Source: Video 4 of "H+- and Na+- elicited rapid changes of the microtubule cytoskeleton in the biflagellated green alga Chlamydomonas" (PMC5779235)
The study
The authors image microtubules in living Chlamydomonas reinhardtii, a unicellular alga with two flagella, and test how changes in ions and acidity, among other treatments, affect them. Acetic acid (HA) is used because it crosses the plasma membrane and then ionises, acidifying the cytosol.

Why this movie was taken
It belongs to a series with lower HA concentrations than the standard acid shock. Wild-type cells expressing EB1-NeonGreen at the endogenous level were resuspended in 5 mM HA (pH 3.5) and recorded immediately. EB1 binds microtubules and is commonly used to mark growing plus ends, which appear as comets in untreated cells. Single-panel widefield fluorescence, shown with inverted contrast (darker means more EB1-NeonGreen). Several cells are in the field, and the paper describes the matching figure images as top views. Recording was 1 frame per second; the printed clock runs from 00:00 to 00:40 (40 s). The scale bar is unlabelled in the frames; the figure's bars are 5 µm.

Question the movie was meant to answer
In wild-type cells in 5 mM acetic acid, where is EB1 found in the cell, and does its pattern move or change over time?

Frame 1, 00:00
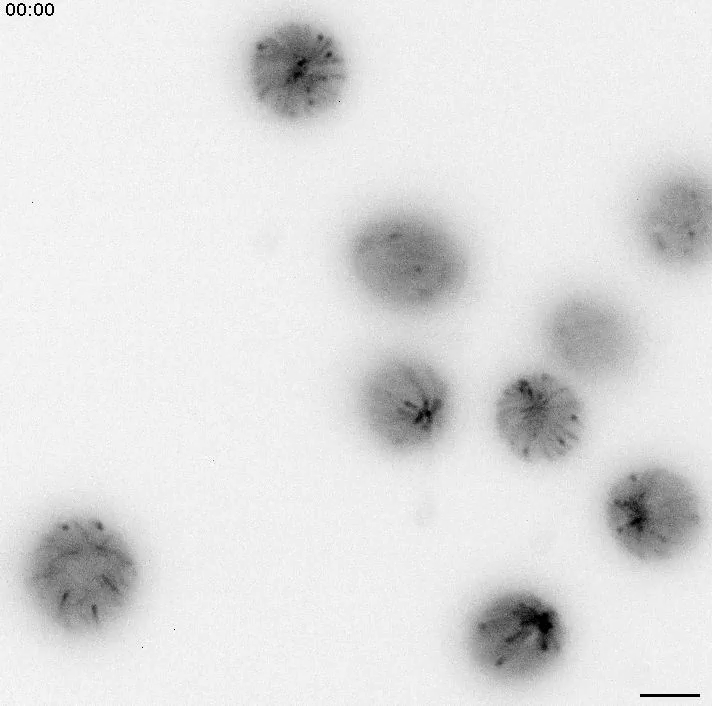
Each round cell is a Chlamydomonas whose microtubules normally start around the basal bodies, at the flagellar end, and run beneath the plasma membrane toward the opposite end. In untreated cells EB1 recognises the freshly added tubulin at growing plus ends, so it forms comets that travel outward and fade as growth stops; the rest is diffuse in the cytosol. At pH 3.5 most acetic acid is uncharged, so it enters the cell and releases protons inside. The experiment asks whether 5 mM of it leaves EB1 tracking growing ends or changes where EB1 sits.

At this first time point EB1 is still bound to structures rather than only dispersed. In the cell nearest the top, EB1 concentrates at a central focus, probably the basal body region seen end-on, with fine lines radiating to the margin and spots near the edge. Other cells have an off-centre focus, consistent with tilt, and one shows mostly short separate streaks near its periphery, as expected of comets. The lowest cell has an especially heavy focus with thick arms, which could be crowded young microtubules or EB1 coating their lengths. Two hazy cells are probably out of focus. A single frame cannot show whether the streaks are moving, and so whether microtubules are growing.

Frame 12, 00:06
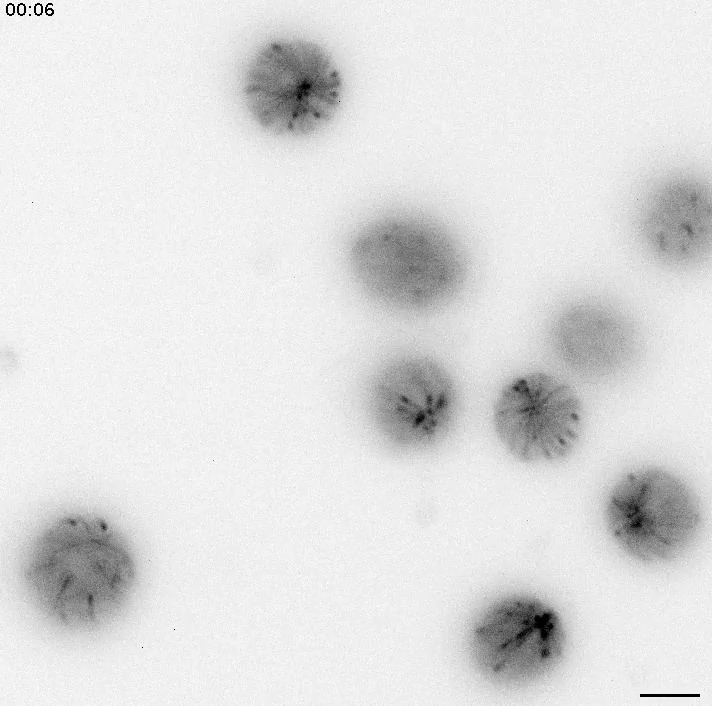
Microtubule plus ends are still growing six seconds on, because EB1 streaks advance along their tracks. In the cell below the large hazy one, the thick arms around the focus resolve into separate short streaks, and one moves about half a micron farther from the basal body region (taking the bar as 5 µm). The lower-left cell shows the other end of the same process: its streaks converge from opposite sides, by roughly 0.5–0.8 µm, with tails trailing toward the margin. It is probably seen from the rear, where microtubules growing beneath the membrane approach the posterior pole. Cell drift cannot carry streaks inward from opposite sides.

In the lowest cell, fresh EB1 extends from the heavy focus behind older segments, so the long line becomes nearly continuous. Several ends probably follow closely spaced tracks, although some EB1 on the shaft is possible.

The cell nearest the top drifts and its focus becomes off-centre, so its new spokes cannot be separated cleanly from rotation. No general loss of EB1 into the cytosol is visible. Either this acid dose is tolerated so far, or acidification is still too slight to stop growth.

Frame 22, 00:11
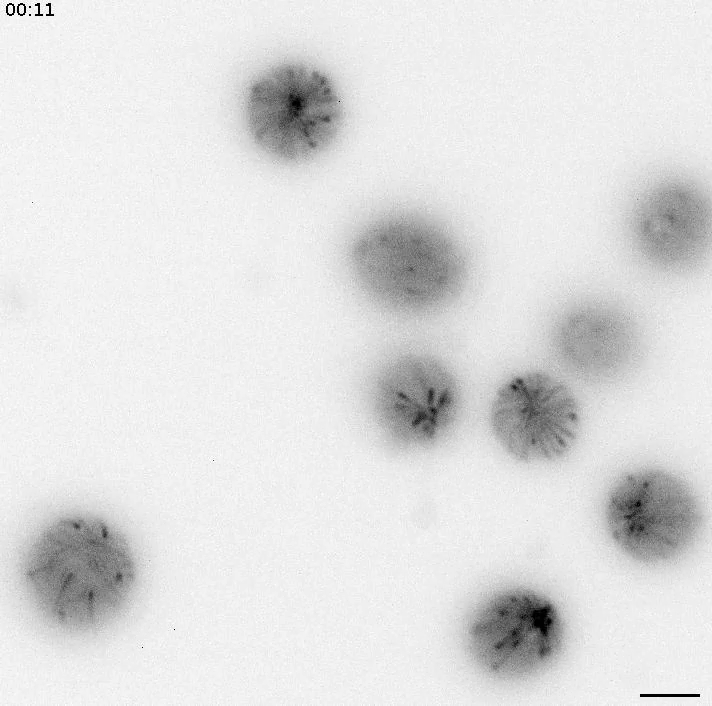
Microtubules keep growing through 11 s, with EB1 travelling at their plus ends. In the lower-left cell, streaks from opposite sides continue toward the centre, most by about 0.3–0.6 µm in five seconds, and new spots appear near the margin behind them. New ends are therefore following earlier ones toward the probable posterior pole.

Below the large hazy cell, one streak moves steadily away from the focus, supporting comets leaving the basal body region. In the hazy cell, several faint spots advance in one direction but at different rates, which fits ends growing on separate tracks better than the whole cell rolling. In the lowest cell, the long line separates into two or three segments that each move outward at roughly 0.1 µm/s. The line was therefore largely a train or close group of plus ends, not stable coating.

The cell with a fringe of marginal streaks looks steadier, because most of its streaks stay at the margin. Microtubules there probably curve down the side of the cell, where growth runs in depth and hardly shows. One spot farther in does move outward. The top cell's changes remain mixed with drift and rotation.

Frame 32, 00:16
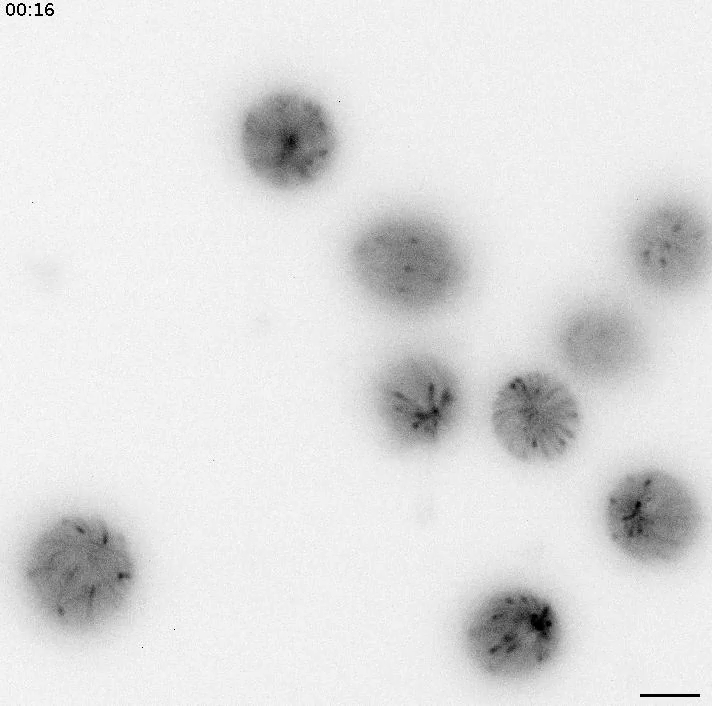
EB1 still rides growing plus ends at 16 s. In the lower-left cell, the inner streak that had come closest to the centre fades, as expected when growth ends near the posterior pole, while the streaks behind it move inward by about 0.3–0.5 µm. EB1 is also thickening at one point on its margin, probably where another end is arriving.

In end-on cells the direction is reversed, because growth starts at the basal bodies in view. Below the large hazy cell, one streak moves outward by about half a micron. In the cell at the right, which hardly shifts, a spot moves up to 0.3 µm toward the margin. In the fringed cell an inner spot does the same, while the marginal streaks stay in place.

Nearer the basal bodies, EB1 forms more connected branches. Streaks join at the focus below the hazy cell, and scattered spots in the right-hand cell give way to a short branched line. Young microtubules are probably crowded there, although EB1 could also be binding along shafts; single microtubules are not resolved.

The upper-right cell's newly visible spots and the top cell's fluctuating spokes mostly reflect focus or tilt. There is still no general loss of EB1 from microtubules.

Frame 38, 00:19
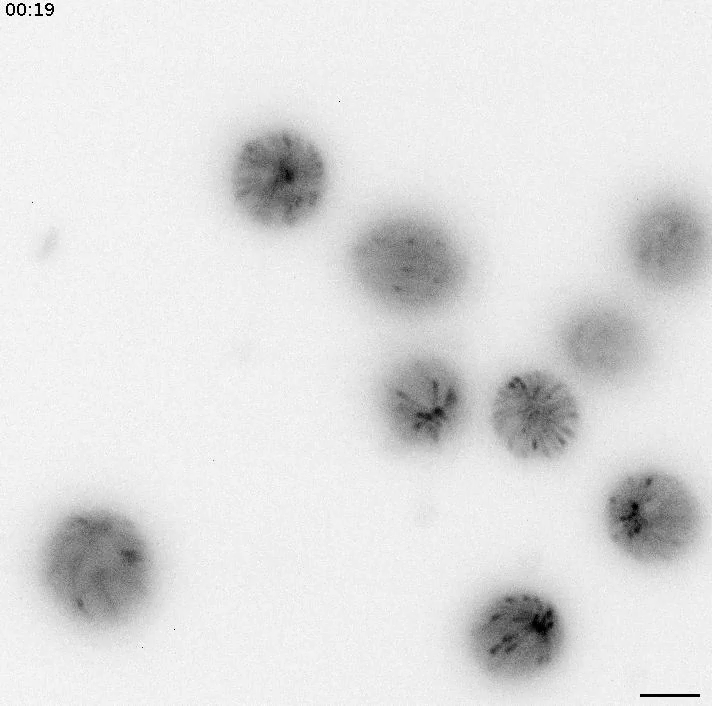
Microtubule ends go on growing at 19 s, at rates that three seconds barely reveal. In the large hazy cell the faint spots all advance the same way, but by different amounts, from about 0.15 to 0.35 µm. Unequal rates fit plus ends on separate microtubules better than a rigid roll, though the signal is weak. In the fringed cell, one spot inside the margin creeps outward by nearly 0.2 µm while the marginal streaks keep their places, probably because ends at the edge are turning down the side of the cell.

In the cell at the right, the branched EB1 line breaks back into clustered spots near the focus, so that line was not stable coating. Ends leaving this crowded region probably keep changing which spots overlap.

The lower-left cell, almost still until now, shifts sideways and loses most of its sharp streaks as a different set appears. It probably rolled or changed focus rather than releasing EB1, because its streaks had been advancing steadily until the moment it moved. The top cell's clearer spokes likewise accompany drift.

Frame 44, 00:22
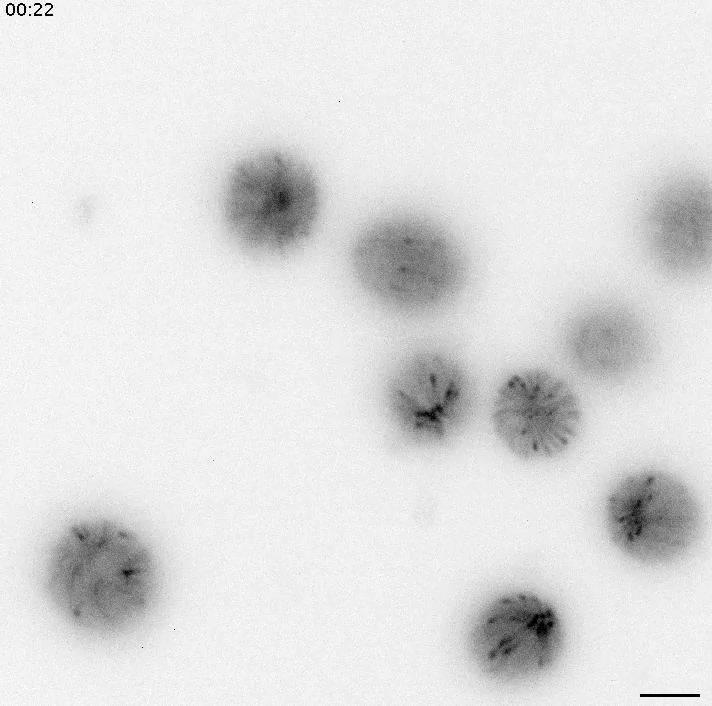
EB1 stays at growing ends at 22 s. Below the large hazy cell, a distinct spot with a thin tail toward the heavy focus moves farther out by roughly 0.3 µm in three seconds, continuing an advance it has made since early in the recording. The tail behind a leading spot is the form expected of a comet on a plus end growing away from the basal body region, although the cell is also tilting slightly. The left-hand line from the same focus largely stays.

In the hazy cell, two spots again advance slightly while a third fades, either because that end stopped growing and lost EB1 or because it left focus. In the fringed cell, a second spot is now travelling outward inside the persistent marginal streaks, so ends continue to enter the visible part of the array.

The lower-left cell regains sharp marginal spots within two seconds, too quickly and collectively for new growth, which supports reading its earlier fading as rolling or defocus. The top cell's blurred spokes are likewise a focus change, not EB1 release.

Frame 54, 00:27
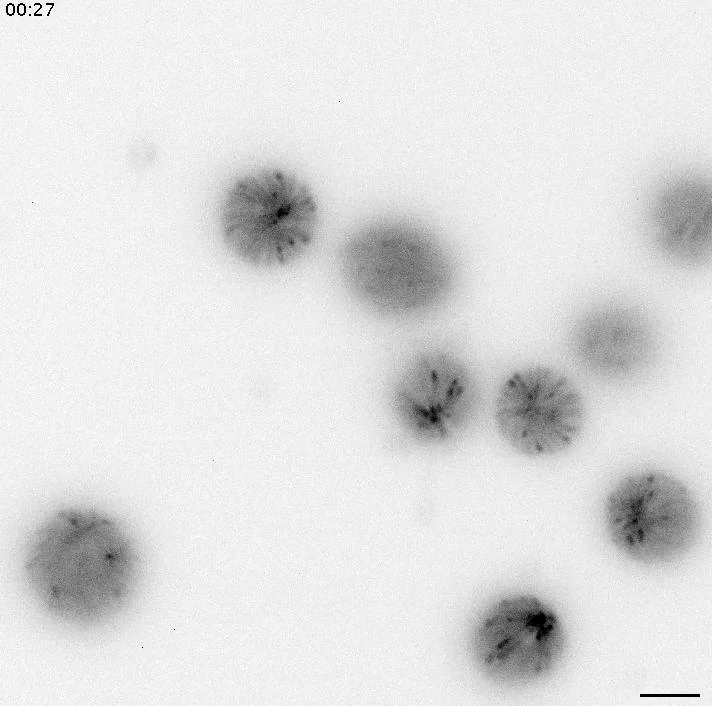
Plus ends continue to grow at 27 s while EB1 near the basal bodies is rearranged. Below the large hazy cell, the thick arms at the focus thin and the left-hand branch fades, so EB1 is probably being lost or redistributed there, though tilt could contribute. The upper spot keeps advancing, by about a third of a micron in five seconds.

The right-hand cell is the clearest witness because it hardly shifts. EB1 spots move away from its focus in different directions: one follows an earlier spot along the same line toward the margin, and a pair moves toward the opposite side. Neither drift nor a simple tilt moves spots outward on both sides of a focus, so these are most likely growing ends. The lowest cell's foremost segment is meanwhile nearing the margin.

The top cell turns sharp within a second, exposing a focus, radiating lines and marginal streaks that mostly persist for four seconds; ends at its margin may be growing in depth. The lower-left cell repeatedly loses and regains streaks as it shifts, and the hazy cell loses its spots during a similar shift. Both fit rolling or defocus better than EB1 release.

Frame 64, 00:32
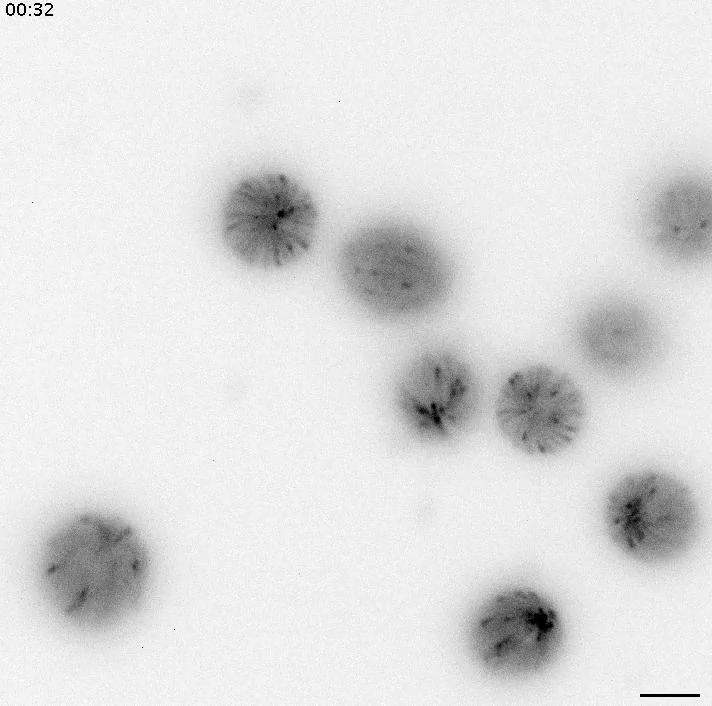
Microtubules are still growing at 32 s, and EB1 near the basal bodies is still being remodelled. In the right-hand cell, the second spot on the line toward the margin advances by nearly 0.3 µm, and a lower spot moves a similar distance the opposite way, while separate spots near the focus merge into a thicker patch. In the fringed cell, two inner spots travel outward by about 0.3–0.4 µm although most of its marginal streaks stay put. In the lowest cell, side-by-side segments blend into one thicker streak farther from the focus.

Below the large hazy cell, the focus and its left-hand arm thicken again while the upper spot moves slowly outward. The fading at 27 s was therefore not lasting loss; new ends are probably loading EB1 on crowded microtubules, with some tilt involved.

The hazy cell regains spots within a second, supporting defocus. Several then barely move, unlike before the cell shifted, so those ends may have paused, or slow rolling may be cancelling their advance. In the top cell, radial lines persist. One streak in the lower-left cell lengthens, but the cell blurs and shifts meanwhile, so this cannot be taken as growth.

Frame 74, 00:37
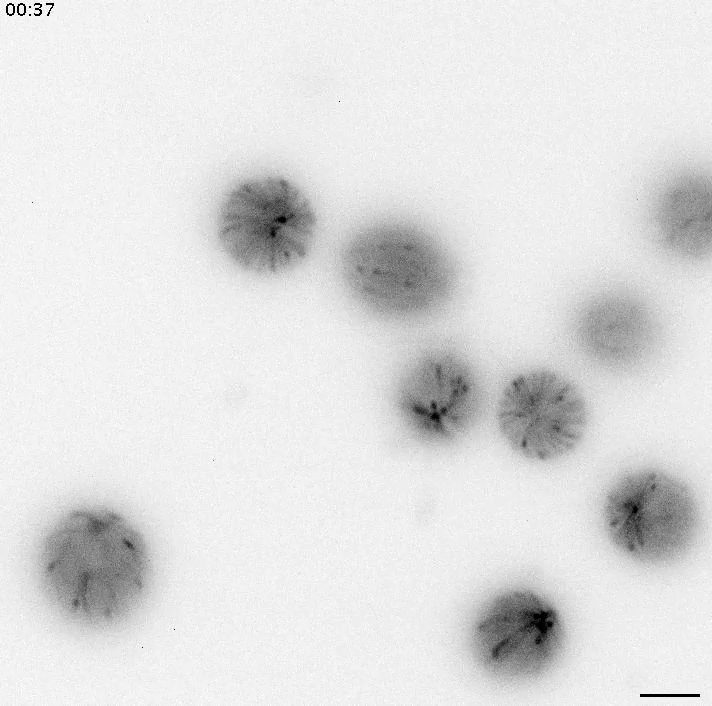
Growing ends still leave the basal body region at 37 s. In the right-hand cell, the patch of clustered spots resolves over about three seconds into a compact focus with thinner lines running from it. Along the line toward its upper margin, an inner spot gains almost 0.3 µm on an outer one that has nearly stopped at the edge, so two ends seem to use one track. The lower spot also keeps moving outward. Crowded comets spreading away from the focus would open the patch in this way, although a slight tilt could help.

Below the large hazy cell, the lower arm of the focus thins as the left-hand arm darkens, and the upper spot advances only slightly, so these neighbouring microtubules do not change in step. In the fringed cell, inner spots slow as they near the margin, where the membrane curves away from view.

The lower-left cell shifts within the first second and then holds still. An inner streak there extends about half a micron toward the centre, as expected of growth seen from the rear, while several marginal spots change little. The lowest cell keeps its heavy focus and long tracks, with no general EB1 release.

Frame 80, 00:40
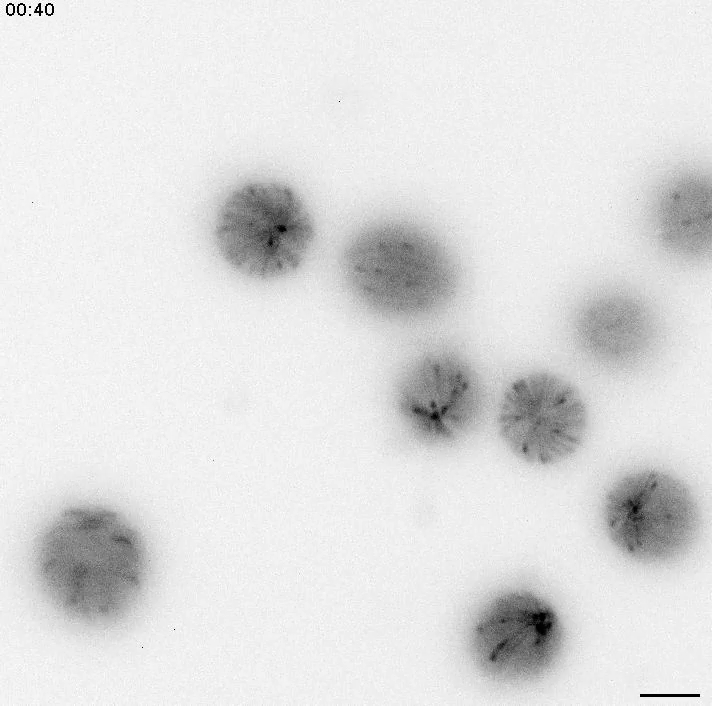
EB1 is still bound to discrete microtubule segments at 40 s, and some ends are still growing, so 5 mM acetic acid has caused neither general release nor a general arrest of growth in these cells during this recording. In the right-hand cell, the inner spot on the upper line and the lower spot take another small step outward. In the lowest cell, EB1 forms one bold, curved streak toward the far side, joined to the focus by only a faint line; this looks like one or more plus ends with a long tail rather than EB1 covering the whole track.

Below the large hazy cell, EB1 keeps its heavy focus, left-hand arm and outer spots, while the path between the focus and the spots on one side becomes more continuous. New ends may be following that path, or EB1 may be binding along shafts; small tilts could contribute.

The hazy cell's spots barely move in three seconds, so some ends there may be paused. The top and lower-left cells shift as their streaks blur, and the upper-right cell gains spots; focus changes explain these better than EB1 release or binding.

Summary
Chlamydomonas microtubules start around the basal bodies and run beneath the plasma membrane, and EB1 in untreated cells rides their growing plus ends. Through 40 s in 5 mM acetic acid, EB1 stays on foci near the probable basal body region, on radial lines and on separate spots and streaks, many of which travel.

The right-hand cell barely shifts, so it is the best guide: spots leave its focus toward opposite margins, and a second spot follows an earlier one along the same line from about 20 s. The fringed cell, the lowest cell and the cell below the large hazy one also send spots outward. In the lower-left cell, streaks from opposite sides converge from 0 to 16 s, as expected where microtubules approach the posterior pole in a rear view. Followed for 10–40 s, most of these ends advance at about 0.05–0.13 µm/s (bar taken as 5 µm).

Marginal streaks in end-on cells hardly move, probably because growth there runs in depth. Three spots in the hazy cell stay still after 28 s, so some ends may pause. The top and lower-left cells also tilt and change focus.

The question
The movie answers both parts. EB1 is near the basal body region and on discrete microtubule segments reaching the margin, above a steady diffuse cytosolic pool, in every sharply focused cell from 0 to 40 s. The pattern does move: comets leave the basal body region and approach the posterior pole, as in untreated cells. Drift or a simple tilt cannot explain streaks diverging from one focus or converging from opposite sides. EB1 is neither generally released nor stably spread along all microtubules. Lower pH, with raised calcium, is reported to freeze EB1-marked growth in this alga [PMC10104144]; this dose does not do so generally within 40 s.

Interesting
1. No cell swims, and no flagella are seen; the top cell only drifts, by roughly 13 µm in 40 s. Acetate at pH 4.5 with calcium is used to trigger flagellar shedding [PMC5068960], so the cells may be deflagellated, but stalled or poorly imaged flagella are possible. Moderate confidence. Test with brightfield imaging and a mutant unable to shed flagella.

2. Successive EB1 spots use the same line in the right-hand cell, and several segments travel close together in the lowest cell. Several plus ends may follow one bundle, perhaps guided by a stable rootlet. Moderate confidence for shared paths, low for the rootlet. Test with labelled tubulin, faster imaging and a marker for acetylated tubulin, which rootlets carry [PMC4888484].

3. Growth may be somewhat slowed. Comets in the paper's untreated movie advance mostly at about 0.1–0.2 µm/s in side and rear views, if that movie also runs at one frame per second, but these cells are mostly seen end-on, which shortens apparent movement. Low confidence. Test with three-dimensional tracking of treated and untreated cells and a cytosolic pH sensor.

